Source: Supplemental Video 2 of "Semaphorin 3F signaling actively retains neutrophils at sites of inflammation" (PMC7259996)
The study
The authors ask whether the secreted axon guidance protein SEMA3F affects neutrophil movement in inflamed tissue, using zebrafish tail wounds, mouse lungs and human blood neutrophils.

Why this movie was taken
It demonstrates how neutrophils were tracked in live mouse lung slices (300 µm, agarose-filled, kept in culture) with Imaris 9.1. The mouse is a Catchup IVM-RED;Lifeact-GFP reporter; its neutrophils carry a red fluorescent protein (tdTomato) and are shown in red. Green is not defined for this movie; it is probably the blood vessel endothelium marker CD31, added to live slices as an antibody and shown green in the companion movie, but Lifeact-GFP cannot be excluded. Neutrophils were detected as spots in each frame, linked into tracks, and checked and corrected by hand. Tracks are coloured by time (blue early, red late). Single view, confocal, ×20 objective. Scale bar 60 µm; the printed clock reads 0:00:00 in the first frame and 0:22:21 in the last. The file may replay the same period with different overlays. Whether this slice received SEMA3F or vehicle is not stated.

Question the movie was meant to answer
How do individual neutrophils move in a live lung slice, and how can their paths be followed over time?

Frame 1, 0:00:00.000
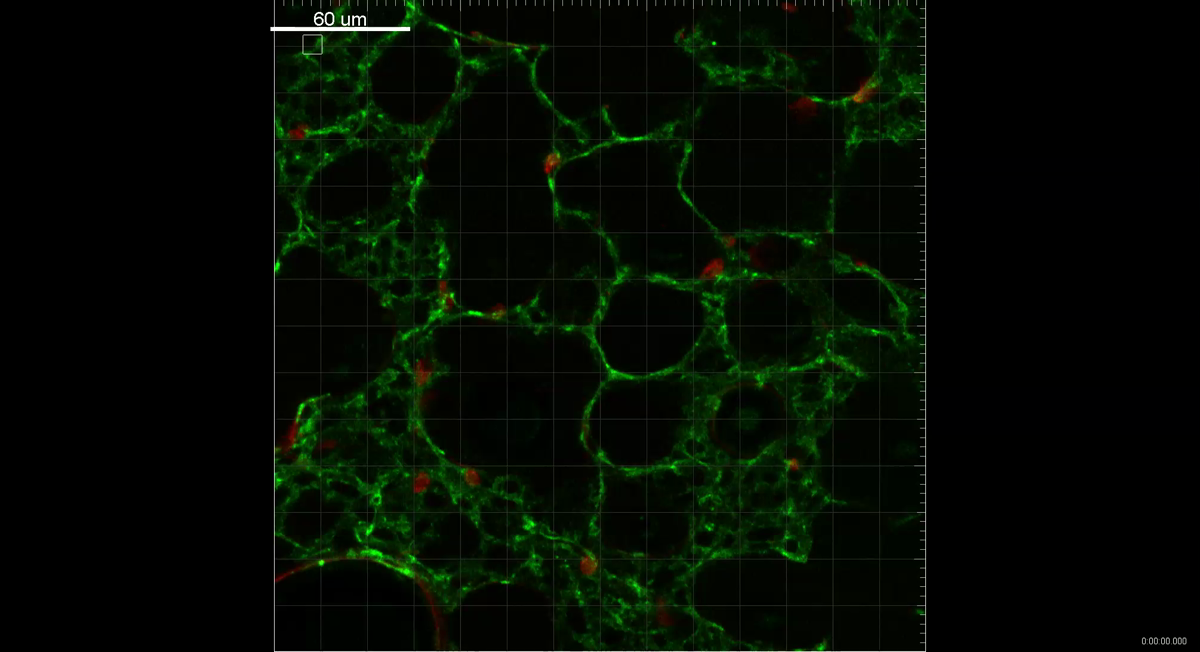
This is living alveolar lung, where thin walls (septa) separate the airspaces and carry a dense capillary mesh for gas exchange. The green marker traces septa as thin lines where they are cut edge-on and as a honeycomb where they lie face-on. That pattern fits CD31 on capillary endothelium, though actin-rich septal cells expressing Lifeact-GFP could look similar. The dark rounded spaces, roughly 40–80 µm across, are alveoli and perhaps ducts, held open by agarose.

Neutrophils normally squeeze through lung capillaries narrower than themselves, so many linger there; in inflammation they also crawl into the interstitium and airspaces. A slice has no blood flow, so sustained movement of one cell relative to the septa would have to be its own actin-driven migration. Tracking each cell asks how far, how fast and how directly it travels.

At the start, one to two dozen tdTomato-positive neutrophils are scattered singly, with no large cluster. Most lie on or within septa, often at wall junctions, and whether they are inside capillaries cannot be resolved. Many are compact, about 8–10 µm across, while a few are stretched along a wall, which may mean crawling or confinement. The thin tdTomato-channel arc around the large lower-left space is not cell-shaped and is probably autofluorescence. One frame cannot show which cells are motile.

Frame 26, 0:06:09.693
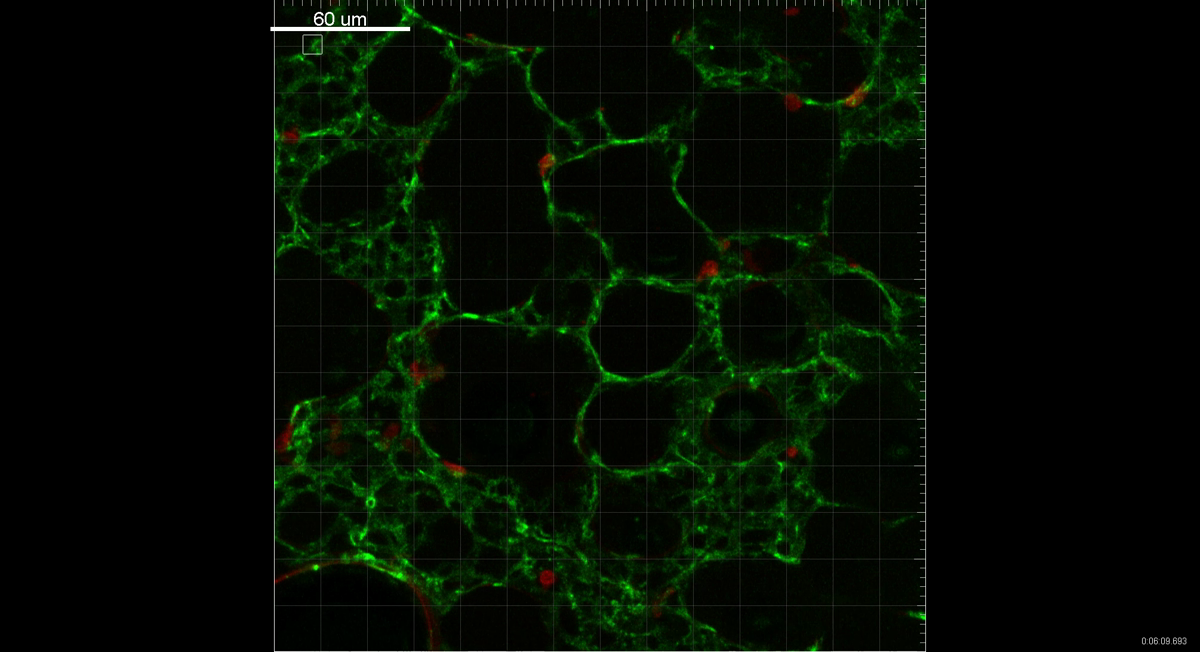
Neutrophils in this slice are behaving differently from one another: some crawl while others hold position. The septa shift together by only about 3 µm, so larger cell movements are migration. The clearest migrant, low in the field, sits compact in its septum for the first minute, then elongates and shifts about 15 µm toward the neighbouring darker space by about three minutes. It then rounds up and stays put, a burst and pause typical of neutrophil crawling, probably driven by actin protrusion and rear contraction.

Another neutrophil probably climbs beside the large central alveolus, then turns away into the septal mesh; other cells appear there, making its identity uncertain. A third flattens against the alveolar wall with little net travel. Two on that alveolus's upper wall are lost from view, probably by leaving the optical plane.

Neutrophils at several other wall junctions barely move relative to the tissue, perhaps adherent or confined. No cluster forms, so nothing yet indicates a shared attractant.

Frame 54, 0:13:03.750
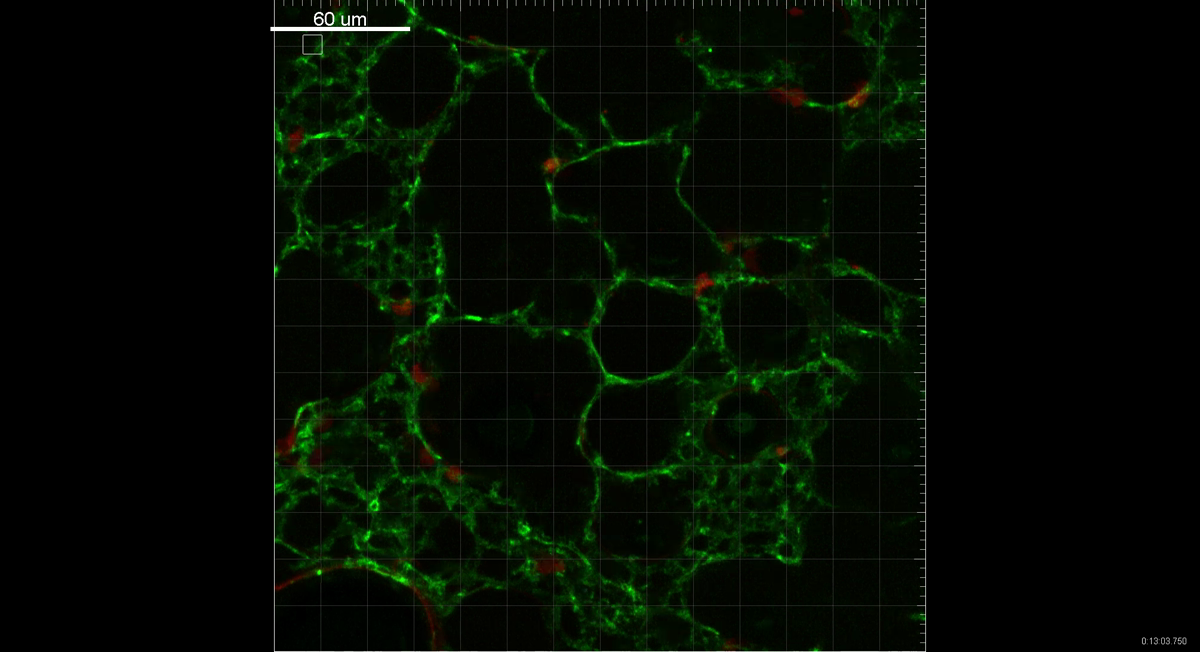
Crawling and holding continue side by side, and one neutrophil now gives a clear path. Near the upper-left corner of the large alveolus it stretches along the septum for a few minutes, gathers itself at the wall junction by about 10:50, then turns into the face-on capillary mesh, gaining about 8 µm in the minute after 11:50 before almost stopping. Such a turn suggests that the septal network channels migration, though whether it crawls inside capillaries or between them remains unresolved.

On the upper-right alveolar wall, a second neutrophil comes into view at about 8:10, moves some 10 µm toward a resting one and lies against it from about 9:10 to 13:03. Adhesion, a shared confining site or overlap in depth could explain so long an association. Another neutrophil probably crosses the mesh to the large alveolus's lower-left wall, approaches a wall-bound neighbour at about 11:50, then backs away about 8 µm, so not every encounter lasts.

A neutrophil in a lower septum crawls to the field's lower edge by about 9:10 and stays partly in view. The earlier burst-and-pause migrant re-elongates yet gains only about 5 µm, so shape change does not guarantee travel. Neutrophils at the upper junctions mostly hold position, arguing against tissue drift. One beside the left wall fades out, probably leaving focus. No shared direction emerges.

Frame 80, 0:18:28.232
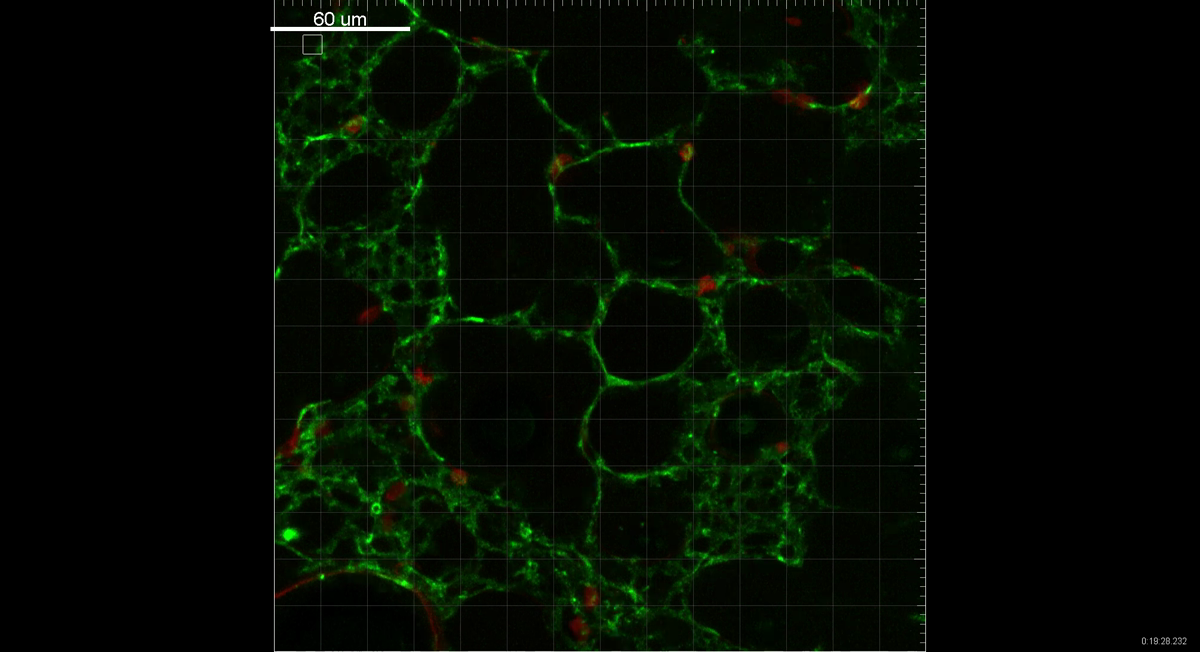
Several neutrophils switch from holding to sustained crawling, and the fastest shows how quickly one can travel without blood flow. It waits partly in view at the lower edge until about 15:00, then covers roughly 55–60 µm by the printed 19:28, about 14 µm/min. Meanwhile the burst-and-pause migrant resumes, gaining about 20 µm. The two converge and overlap near 18:30, so which is which afterward is uncertain. Two cells meeting could be chance or local signalling.

Near the upper left, a neutrophil that had been almost still advances about 25 µm, nearly half in the last minute, a start probably set by renewed actin polarity. Another leaves the face-on mesh toward the adjacent dark space. It passes over a bright green-channel spot that stays behind, arguing against uptake; entry into the airspace is unproven. A separate rounded body about 6 µm across, bright in the green channel with almost no tdTomato signal, appears at the left edge by about 15:00 and then shifts only a few µm; it is probably not a reporter neutrophil but another leukocyte, platelets or debris.

The neutrophil beside the wall-bound cell probably retreats into the septal mesh, while that neighbour, the abutting upper-right pair and several others at upper junctions stay put. One appearing on an upper wall probably entered focus. Headings still differ, so no common attractant is evident.

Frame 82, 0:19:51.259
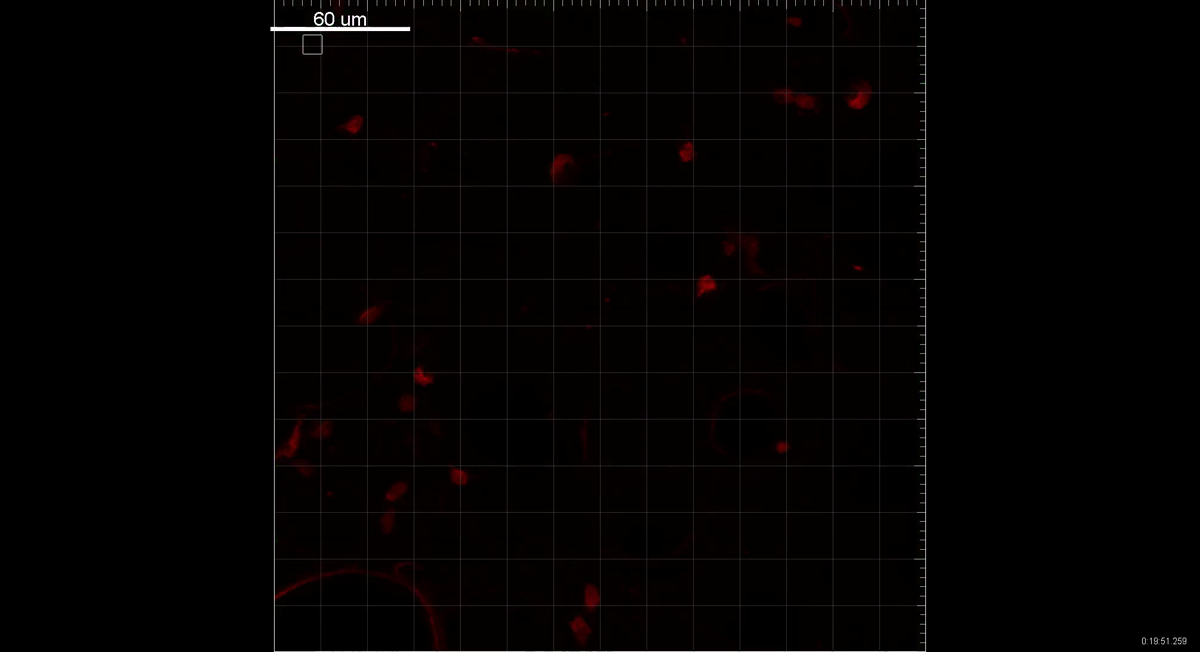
No new neutrophil behaviour can be read from this step. The slice is recorded about once a minute, and the cell image at 19:51 is the same recorded moment as at the printed 19:28, so unchanged positions do not show that the fast cell has slowed or paused. The green channel is switched off in the display, so its disappearance does not mean the septal capillaries have changed.

The two neutrophils that overlapped low in the field lie about 14 µm apart here, one minute after the overlap, so their meeting has not held them together. On the upper-right alveolar wall, by contrast, two neutrophils still abut after about ten minutes. Encounters therefore differ in duration, perhaps because some cells adhere or share a confining site, although bodies stacked in depth could look the same.

With the septal signal hidden, thin arcs in the tdTomato channel still follow the lower-left space and a few alveolar walls. This strengthens the autofluorescence reading, perhaps from elastin or collagen. The compact or elongated bodies are the neutrophils to be tracked; the arcs should be excluded.

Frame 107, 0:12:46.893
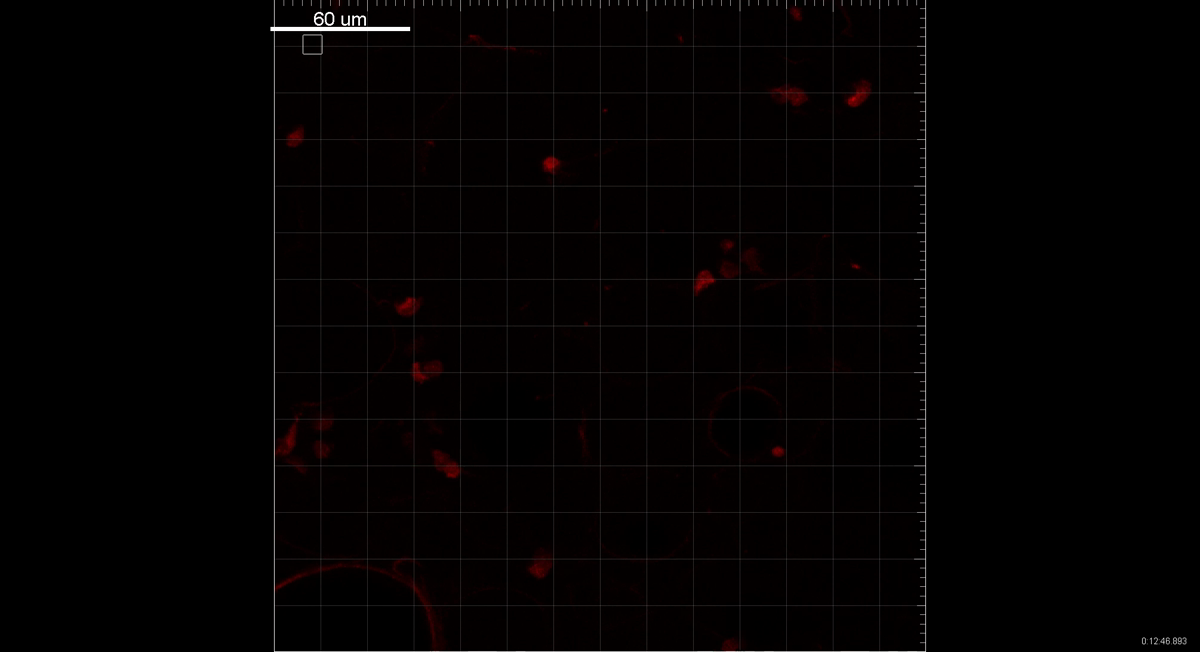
The clock runs backward here, so this is a replay of known minutes, not neutrophils retracing their paths; I describe it in true time order. With the septa hidden, the low burst-and-pause migrant shows how uneven crawling is. It is stretched at 13:54, covers about 18 µm over the next two recorded minutes, then gains only about 7 µm in the following two. Its burst, about 9 µm/min, is slower than the fast migrant's 14 µm/min but well above its own resting rate, so average speed hides switching between polarized and stalled states.

A second encounter emerges. The neutrophil leaving its wall-bound neighbour retreats into the mesh while another crawls in from the left, roughly 30 µm in five minutes. They overlap around 17:35–18:43 and lie about 13 µm apart by 19:51, so they probably pass or touch briefly. The upper-right pair, in contrast, remains side by side throughout. Shared septal routes, local signals or adhesion could explain such differences.

The fast migrant can be followed back to a body resting partly in view at the lower edge from 12:47 until about 15:00. It was therefore probably a paused neutrophil that set off, rather than a new arrival.

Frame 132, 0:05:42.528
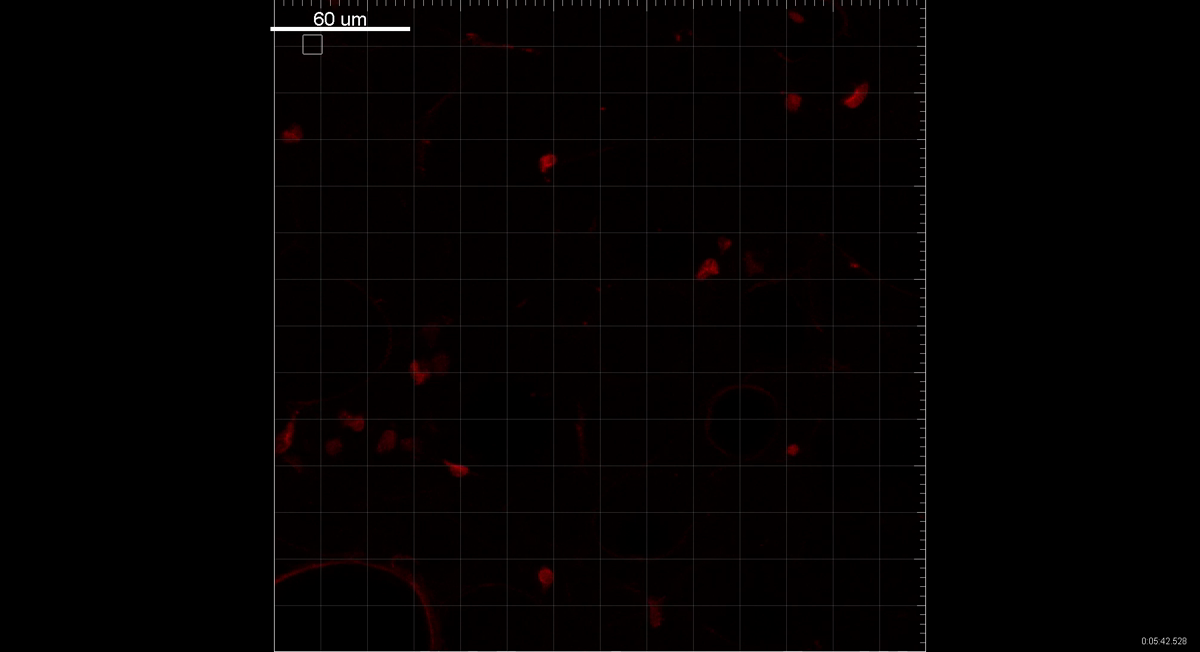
Played in reverse from 12:47 to 5:43, this stretch shows in true order that crawling neutrophils often pause and turn. One, stretched in a lower septum at 5:43, stays nearby until about 6:50, then crawls roughly 35 µm along a bent path to the lower edge by 9:23 and lingers there. Part of a body stays in view at that edge in every image to 12:47, so this is probably the later fast migrant: a neutrophil that crawled, rested for minutes and later repolarized.

The neutrophil that turned upward into the mesh is at first only a dim patch, if visible at all; it brightens by 7:58, probably rising into focus. By 9:23 it looks forked at the junction, then is compact by 10:31 before moving on. Competing protrusions, with one retracting, would explain this, though two overlapping cells could too.

On the upper-right wall, a second neutrophil appears at about 8:00, moves toward a resting one and lies against it from 9:23 onward. Elsewhere contact does not hold: from the same left-hand group, one neutrophil moves about 15 µm left and dims, while another probably crosses about 30 µm rightward to the wall-bound cell. Opposite headings from neighbouring cells argue against one dominant attractant.

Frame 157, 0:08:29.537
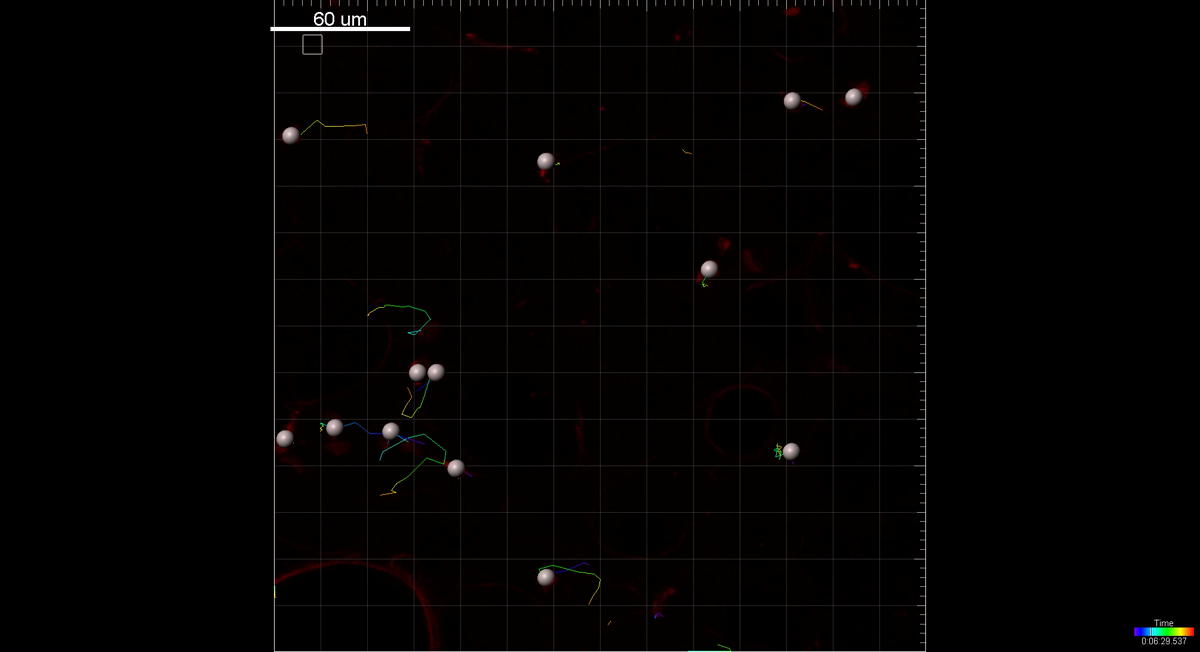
The tracks now separate how far a neutrophil crawls from how far it gets. They cover the whole recording, so segments ahead of a cell belong to later times. The low burst-and-pause migrant goes about 18 µm one way, doubles back past its start and turns again, so roughly 55 µm of crawling yields only about 20 µm net. The cell that neared the wall-bound neighbour also loops back, supporting repeated repolarization rather than steady attraction. A small tangled track, by contrast, marks a nearly stationary neutrophil, perhaps confined; up to about 3 µm of its wandering could be the tissue's own shift.

In true order, a single body in the left-hand group at 2:01–3:27 resolves into two neutrophils by 4:34. One crawls about 24 µm left between 3:23 and the printed 6:29 (about 8 µm/min), while the other stays, so they had probably overlapped or touched, or one entered focus.

The lower-septum neutrophil loses its spot by 6:29 while still visible, and a separate fragment lies at the lower edge. The displayed tracks therefore split this cell's journey, so its crawling distance would be underestimated.

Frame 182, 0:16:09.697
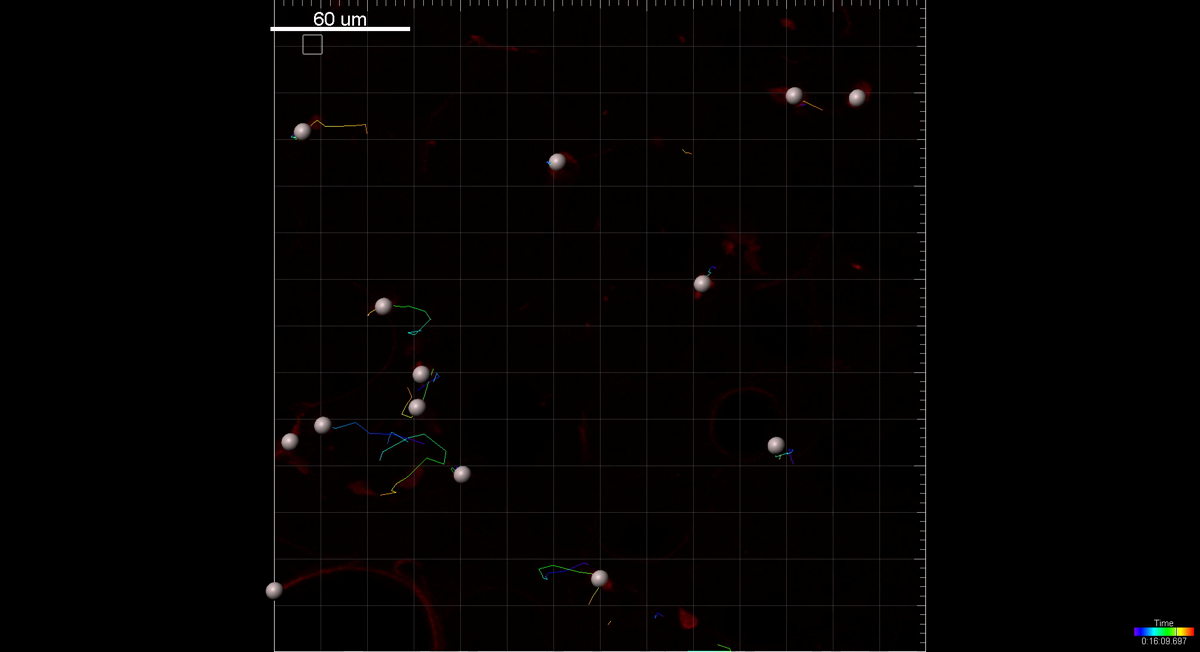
Neutrophils here alternate between resting and crawling on their own schedules. The low burst-and-pause migrant barely moves from the printed 6:29 to 11:08, then covers about 25 µm by 16:09. The turning cell crawls into the septal mesh as that pause ends, then slows after 14:36. Such unsynchronised starts suggest local or cell-intrinsic repolarization rather than a shared cue.

The looping neutrophil comes within about 8 µm, roughly one cell width, of its wall-bound neighbour at 11:08, and is some 21 µm away by 14:36. The neighbour stays put. Brief contact is possible, but there is no lasting adhesion between these two. On the upper-right wall the outcome differs: an unspotted neutrophil joins a spotted one by about 9:35 and stays against it through 16:09, so tracking follows only one member of a persistent pair.

The neutrophil at the lower edge carries a spot from about 9:12 to 15:46, then lies about 15 µm inward at 16:09 without one. The displayed tracks may therefore miss the start of its burst. Conversely, the spot where the lower-left arc meets the field edge may be autofluorescence.

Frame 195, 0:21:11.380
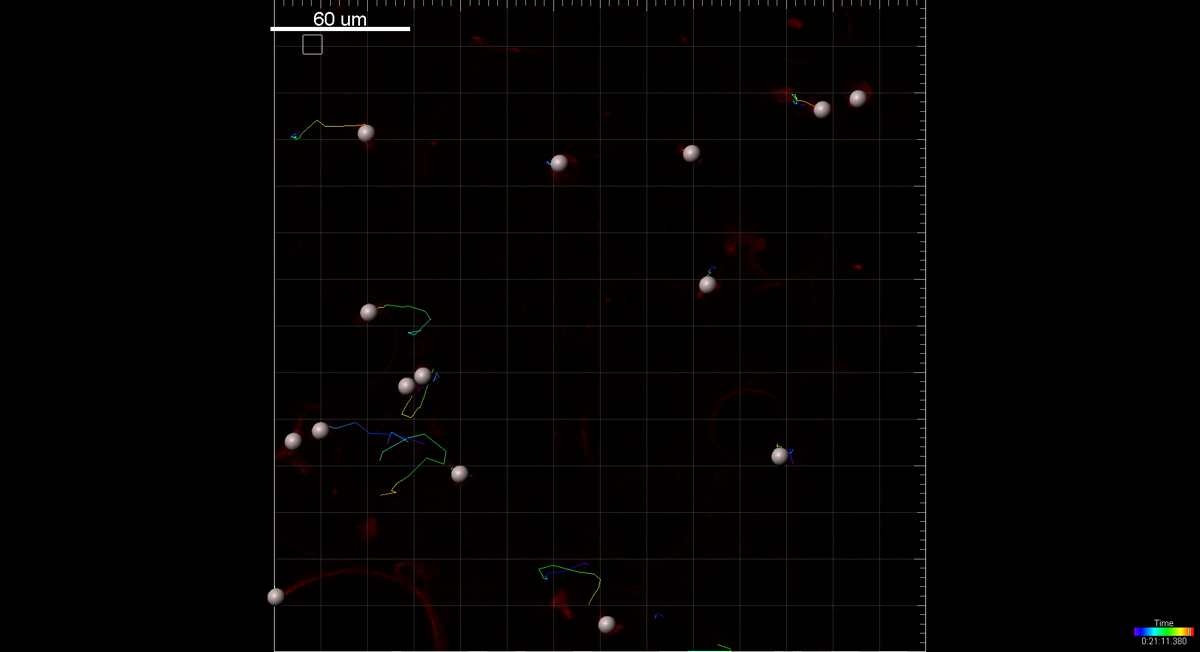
Neutrophils keep switching between slow and fast crawling, and two encounters end in separation. Low in the field, two cells overlap near the printed 18:52, then lie about 23 µm apart by 21:11, so they met without forming a lasting cluster. Only one spot marks them at a time, and it alternates between two tracks. The fast migrant's burst is therefore largely untracked, as suspected, and which cell left in which direction remains uncertain.

Near the upper right, the pair that had abutted for about ten minutes comes apart. The spotted neutrophil stretches and moves about 13 µm along the wall by 21:11, while its unspotted partner stays and keeps the tdTomato signal at the old site. A long contact can thus be released, perhaps when one cell repolarizes.

Near the upper left, a neutrophil covers about 5–6 µm in one recorded minute to 18:52, then about 11 µm in the next, before slowing and turning. This is probably a renewed burst of actin-driven protrusion.

In the septal mesh, a dim neutrophil first withdraws from its nearly stationary neighbour, then doubles back, closing the gap from about 18 to 8 µm. Chance, local signalling or a shared septal route could explain that return. Below the ended looping track, an unspotted neutrophil is also still changing shape.

